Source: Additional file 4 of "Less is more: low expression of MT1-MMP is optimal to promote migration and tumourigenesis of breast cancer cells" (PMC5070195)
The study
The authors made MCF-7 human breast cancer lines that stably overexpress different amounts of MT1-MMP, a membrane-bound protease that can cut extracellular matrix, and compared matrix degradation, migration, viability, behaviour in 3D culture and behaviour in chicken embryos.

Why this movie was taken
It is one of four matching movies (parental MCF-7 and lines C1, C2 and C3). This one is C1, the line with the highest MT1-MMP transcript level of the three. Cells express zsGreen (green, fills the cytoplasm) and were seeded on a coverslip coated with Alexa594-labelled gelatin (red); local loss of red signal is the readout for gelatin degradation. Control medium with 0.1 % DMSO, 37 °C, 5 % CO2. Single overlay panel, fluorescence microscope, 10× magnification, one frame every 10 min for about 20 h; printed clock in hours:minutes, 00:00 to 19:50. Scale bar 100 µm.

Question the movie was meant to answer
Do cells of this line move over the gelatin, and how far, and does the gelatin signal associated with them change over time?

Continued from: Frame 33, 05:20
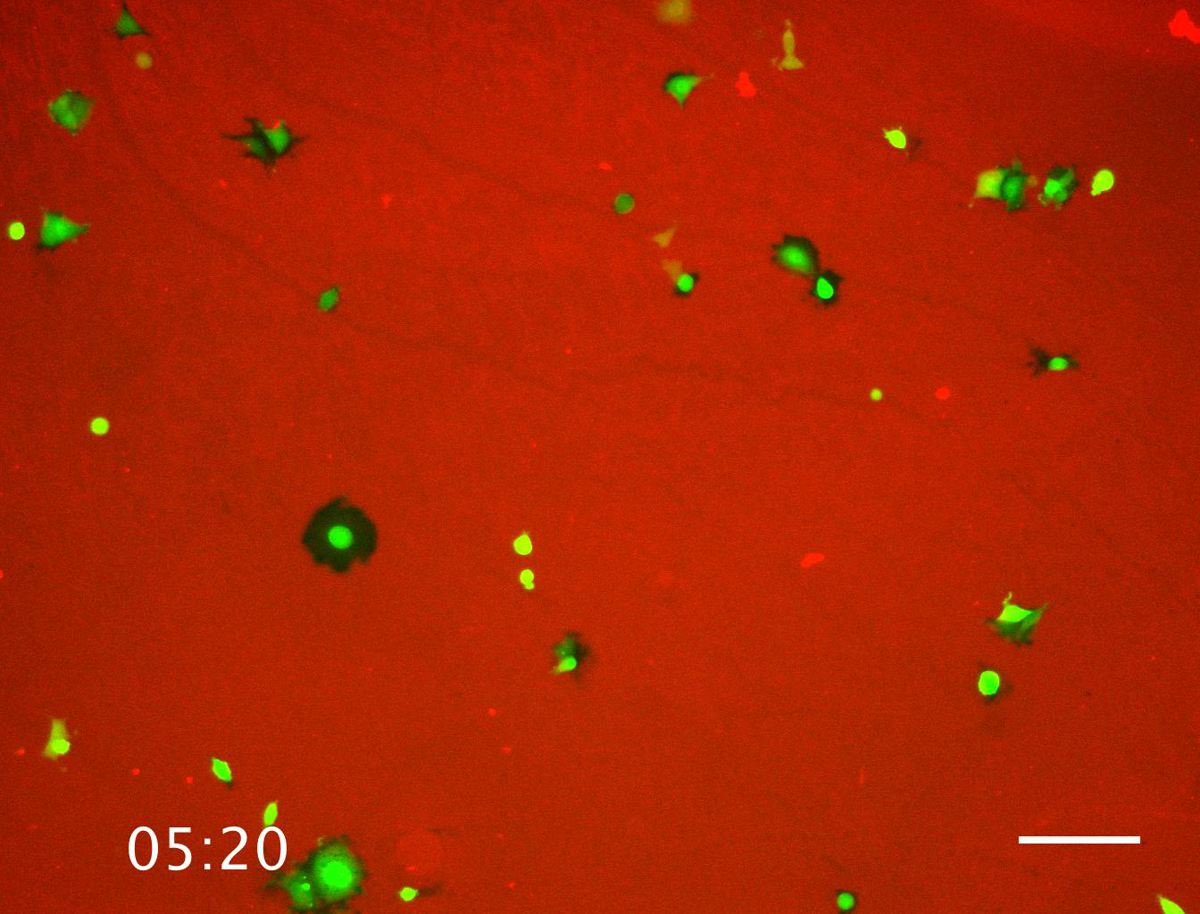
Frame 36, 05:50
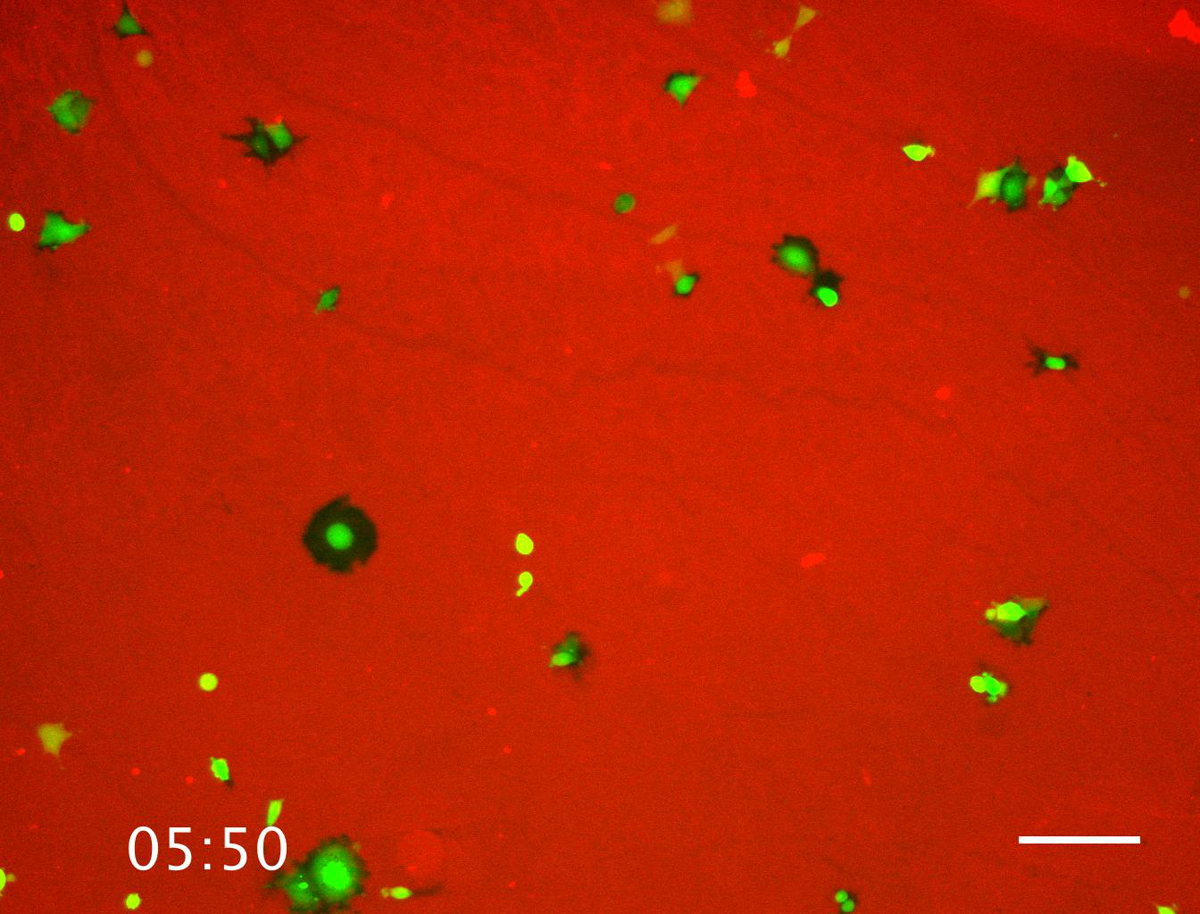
One cell divides while another begins to crawl along gelatin it degrades. The round cell at the lower right, over its cleared patch, has been a sphere about 20 µm across since 03:00; at 05:30 it becomes two equal touching bodies, which then bleb but stay together. Their combined outline is about a third larger than the sphere's, as expected when one sphere halves, so arrival of a second cell is unlikely.

The elongated cell near the large lower-edge pair shifts about 10 µm toward that pair and exposes about 25 µm of the narrow dark streak behind it, the nearest thing yet to a degradation trail, though a retracting process could also have left it.

At the right, a bright round cell beside a degrader moves about 20 µm, extends a process and lies against that neighbour, probably by crawling. The compact bright cell settles as a two-pointed cell beside its faint patch. A round cell leaves its spread companion and drifts off, so that contact was not firm.

The disc grows only slightly, the upper-right footprints by about a tenth, and the spindle's body just shuttles again.

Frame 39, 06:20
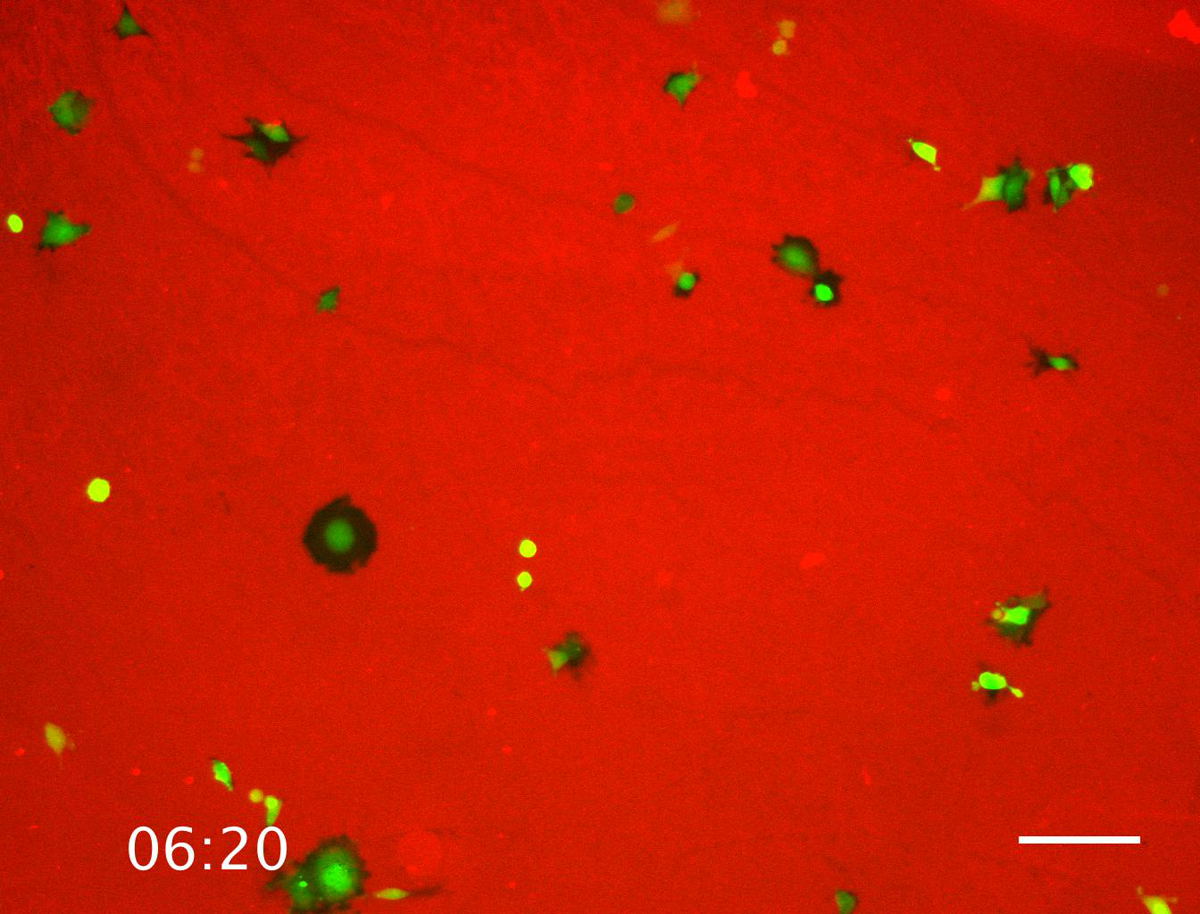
Adherent cells stay on the sites they have cleared while their shape keeps cycling between rounding and protrusion. The bright cell lying against a degrader at the right pulls in its process and rounds up, so its approach has not become sustained crawling. The compact cell of the central pair shifts only about 5 to 10 µm within its dark patch, probably by alternating traction on existing adhesions. The isolated disc hardly widens; its dimmer zsGreen accompanies a field-wide imaging change.

At the lower right, a dim cell reaches out from beneath its bright neighbour and pulls back somewhat, leaving a darker fringe beyond the old footprint, so probing again extends gelatin loss. Below it, the two bodies born at 05:30 lose their separate outlines and become one elongated shape with a small stalked lobe, probably daughters pressed together as they put out processes.

The elongated cell near the lower-edge pair keeps inching toward it, by about 6 µm, and its exposed streak lengthens accordingly, which favours a trail over a single retraction. A round cell enters and moves about 60 to 70 µm per 10 minutes without gelatin loss, again consistent with drift.

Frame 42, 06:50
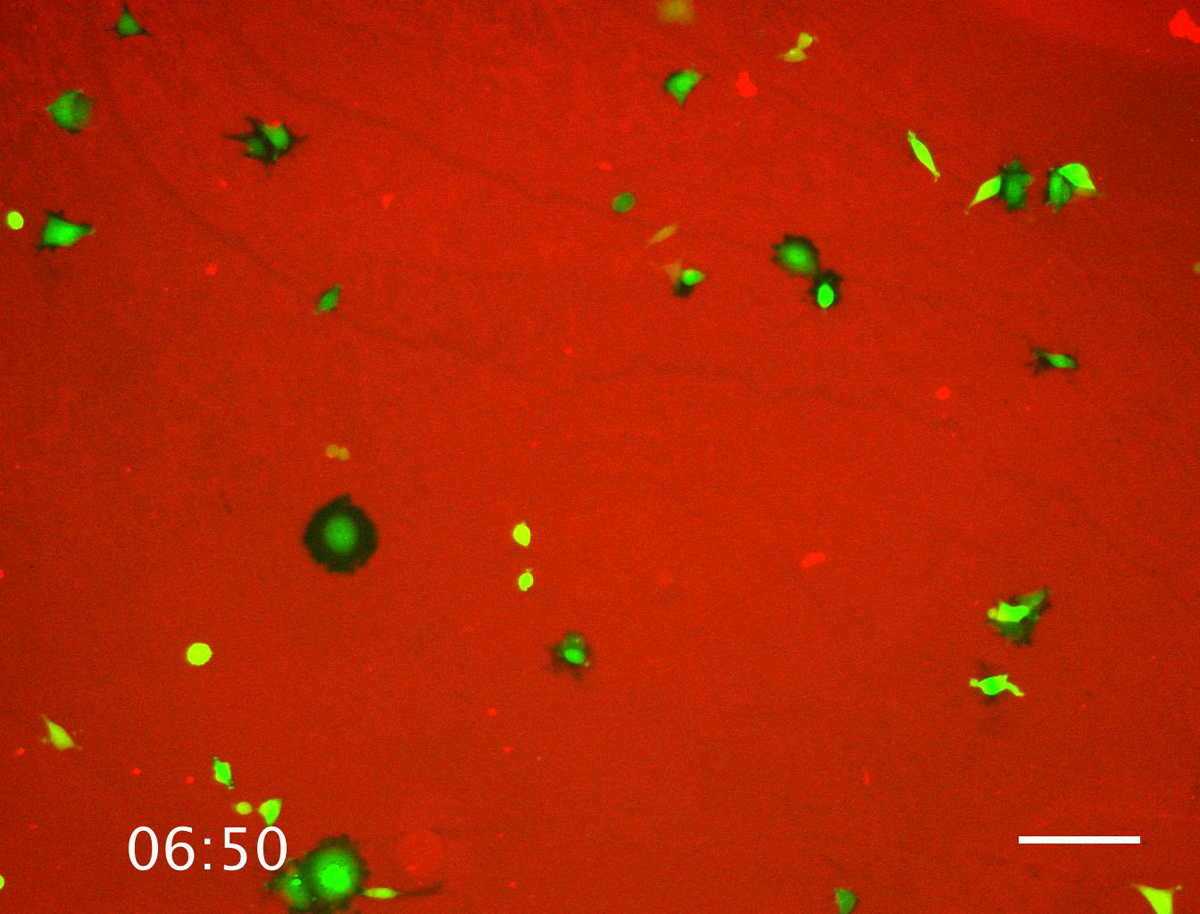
The recently rounded cells are spreading again, mostly by actin-driven protrusion, while gelatin loss continues at established sites. At the right, the bright cell against a degrader flattens into a fan, its companion near the neighbouring degrader narrows to a taper, and the nearby two-pointed cell lengthens to about 45 µm. The first two expose no dark patch, although bright cytoplasm could hide early loss; the two-pointed cell still lies across its older faint one. The clearest new loss is at the lower right, where the dim cell's protrusion leaves a wider cleared flank beside its bright neighbour.

The joined daughters below it now extend a process at each end and remain over their patch, which argues against cell death.

Local crawling still reuses cleared matrix: a bright cell shifts about 15 µm from the edge to the centre of its star-shaped patch, while another shifts 5 to 10 µm and uncovers part of its own. The elongated cell moves another 8 µm or so toward the lower-edge pair, lengthening its streak. The disc hardly widens. A round cell and a doublet travel about 160 and 270 µm in a similar direction without trails, again fitting passive drift.

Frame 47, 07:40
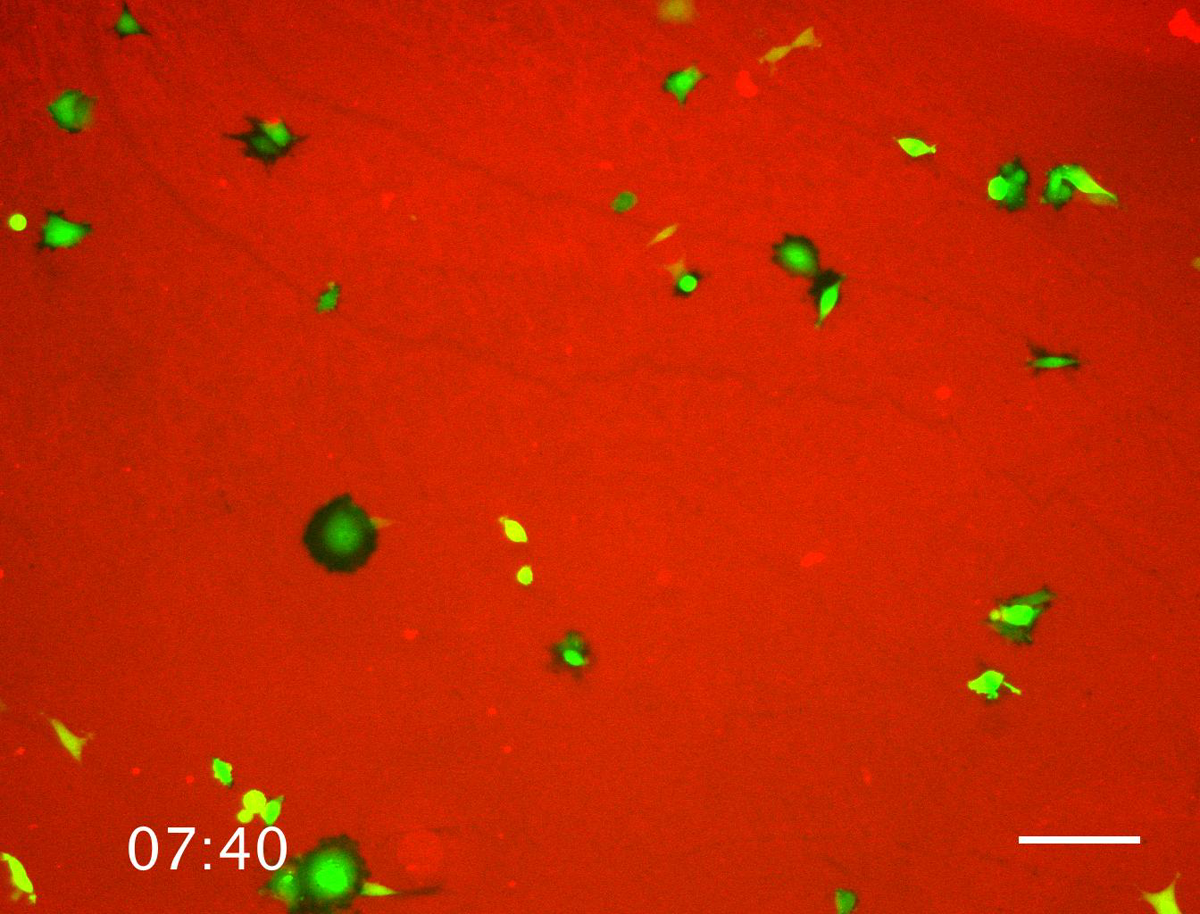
Cells at the degradation sites keep rounding and re-extending, and several widen their footprints as they do so. At the lower right the cleared flank grows again under the dim probing cell. The smaller cell of the central pair goes from oval to spindle by 07:10 and pushes a tip about 10 to 15 µm beyond its cleared patch. Actin-driven protrusion probably carries it onto intact coating, and it holds this shape to 07:40. No dark streak is visible there, so contact may be too recent, or cytoplasm may hide early loss. At the right, neighbours of the two degraders behave oppositely: one rounds up, while the other's fan draws out into a taper. The cell beside the dim spindle also rounds over its patch; rounding alone does not establish mitosis.

The elongated cell reaches the margin of the lower-edge pair and pauses, with its streak unbroken behind it.

Passive transport now ends at other cells. The dim doublet lands on the disc at 07:00 and sends processes across its edge by 07:30, so the arrivals are probably attaching. A round cell drifts about 55 µm per 10 minutes, then stops against a small cluster. The disc hardly widens.

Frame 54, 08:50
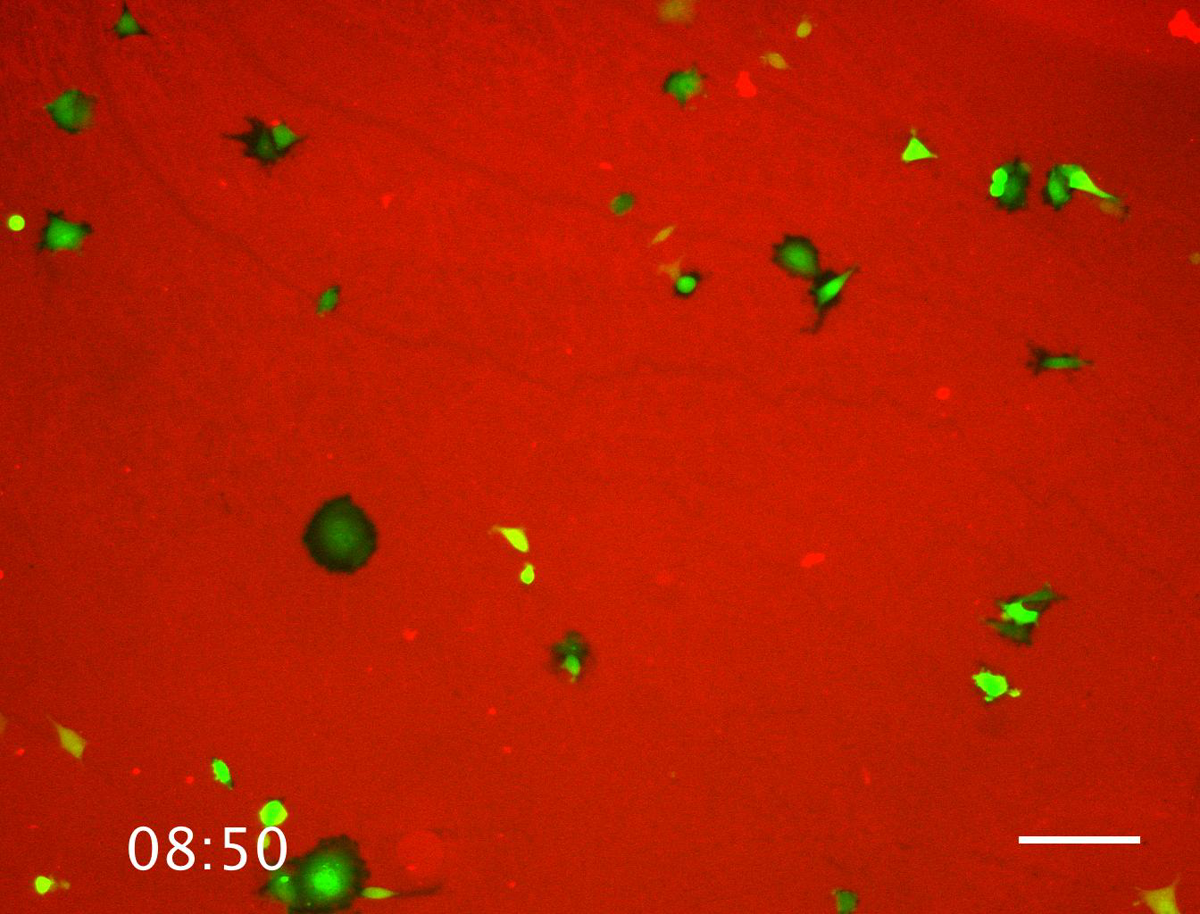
A degrading cell now reveals that its protrusion had been clearing gelatin. The smaller member of the central pair stretches further by 08:00, then by 08:20 draws its body away and points a new tip in the opposite direction. A curved dark streak about 25 to 30 µm long stays where its old process lay on previously intact coating. This supports hidden early loss under cytoplasm, probably MT1-MMP delivered along the process, though pulling on the gelatin could contribute. It records probing and reversal within a footprint rather than directional migration.

The round cell against the right-hand degrader stays round until 08:30, then becomes two similar, touching bodies by 08:40. After such sustained rounding, division is likely.

Elsewhere, two joined dim spindles, the daughters of the 03:10 division, retract and separate, and the two-pointed bright cell becomes triangular. At the disc's edge the arrivals retract by 08:00 onto the cleared area, then appear as a thin crescent of zsGreen along the inside of its margin, so they probably attached and flattened there. The disc hardly widens; its zsGreen dims and evens out, perhaps as the cells flatten together.

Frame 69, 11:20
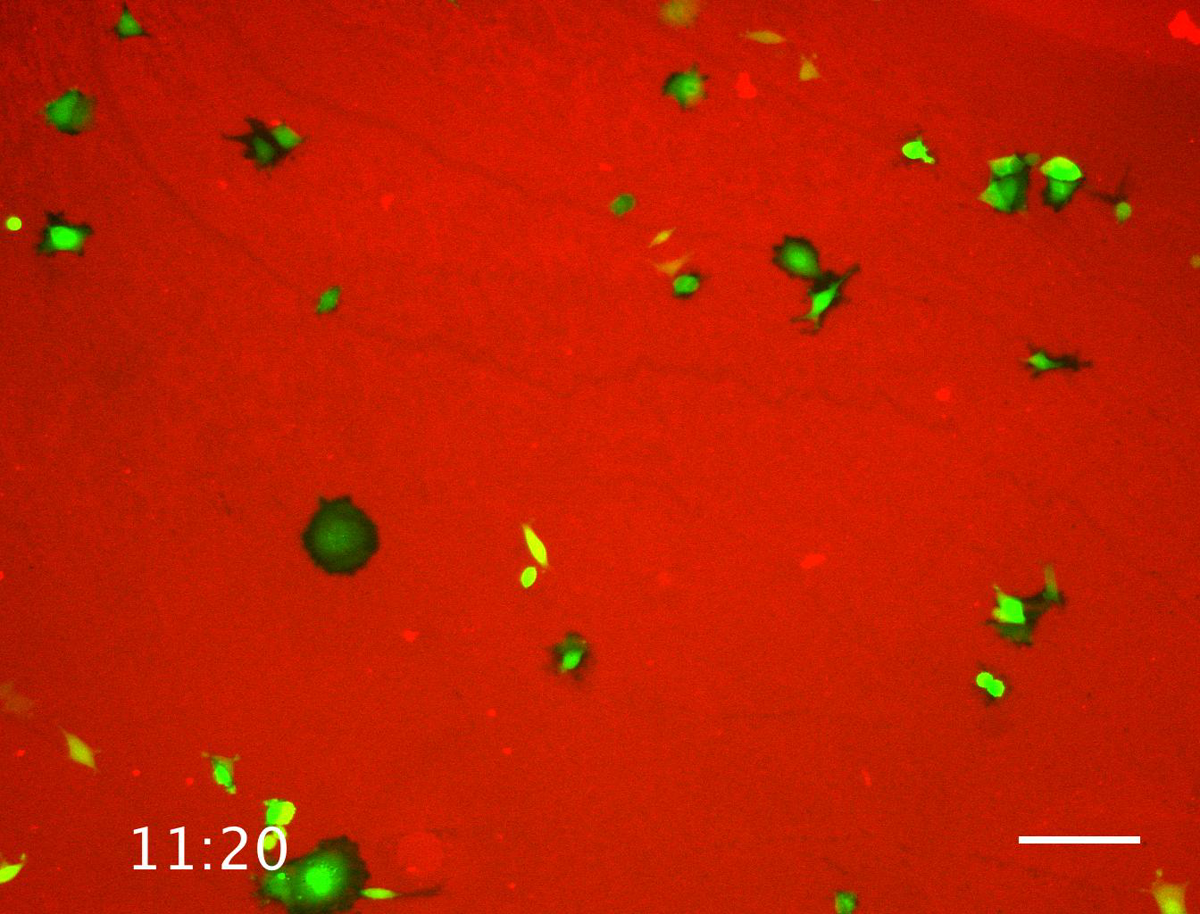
Cell division becomes the clearest activity, and it happens on cleared gelatin. The cell beside the small dim spindle, round since about 07:20, becomes two touching bodies at 10:20 that then flatten together, as expected of daughters re-adhering. At the far left, one of the cells sharing a jagged footprint rounds from 10:00, becomes two bodies at 10:40 and flattens again by 11:20. The two bodies against the right-hand degrader spread over it, strengthening that division. The tapered cell by the neighbouring degrader rounds, appears double at 10:30 and flattens into a cap; division is likely but less certain. The joined pair from 05:30 instead rounds into two distinct bodies by 10:10.

Probing continues within footprints, and total gelatin loss rises by roughly a tenth. The spindle in the central pair sends its process back along its curved streak, while the cell near the crease draws its body to one end. A dim cell at the far right rounds up and exposes a branched dark streak about 30 µm long, probably loss beneath former processes.

A bright spindle and its small companion change shape or shift locally over gelatin that keeps its signal; surface MT1-MMP may vary between cells. The disc grows slightly.

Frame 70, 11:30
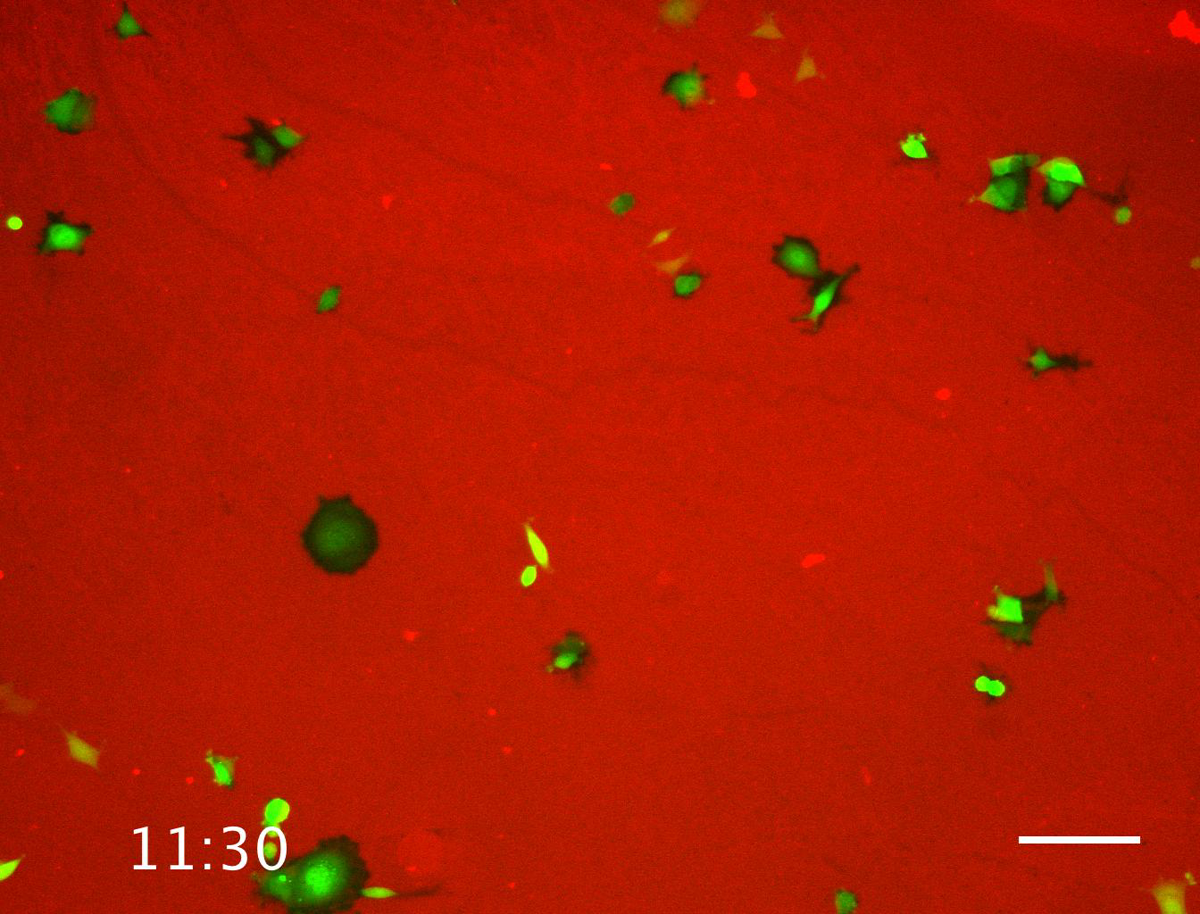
Adherent cells redirect their protrusions within minutes while their bodies stay on cleared gelatin, and over these ten minutes no patch clearly grows. The compact bright cell near the two right-hand degraders withdraws its single blunt process and puts out small lobes on another side, moving only a few micrometres. Nearby, the left degrader's group extends a thin tip past its footprint, and the cap-shaped cell by the other degrader draws out pointed corners around its neighbour, probably as it re-adheres after the likely division. This turnover probably reflects actin assembling at one edge as adhesions release at another, too briefly for visible gelatin loss.

A cell above the large lower-edge pair looks rounder because the bright loose cell that has rested against it since about 07:20 shifts over it, so this is not mitotic entry. The two touching bodies below the lower-right degrader, probably sisters from the 05:30 division, realign without flattening. A dim spindle over intact coating becomes triangular, again without gelatin loss.

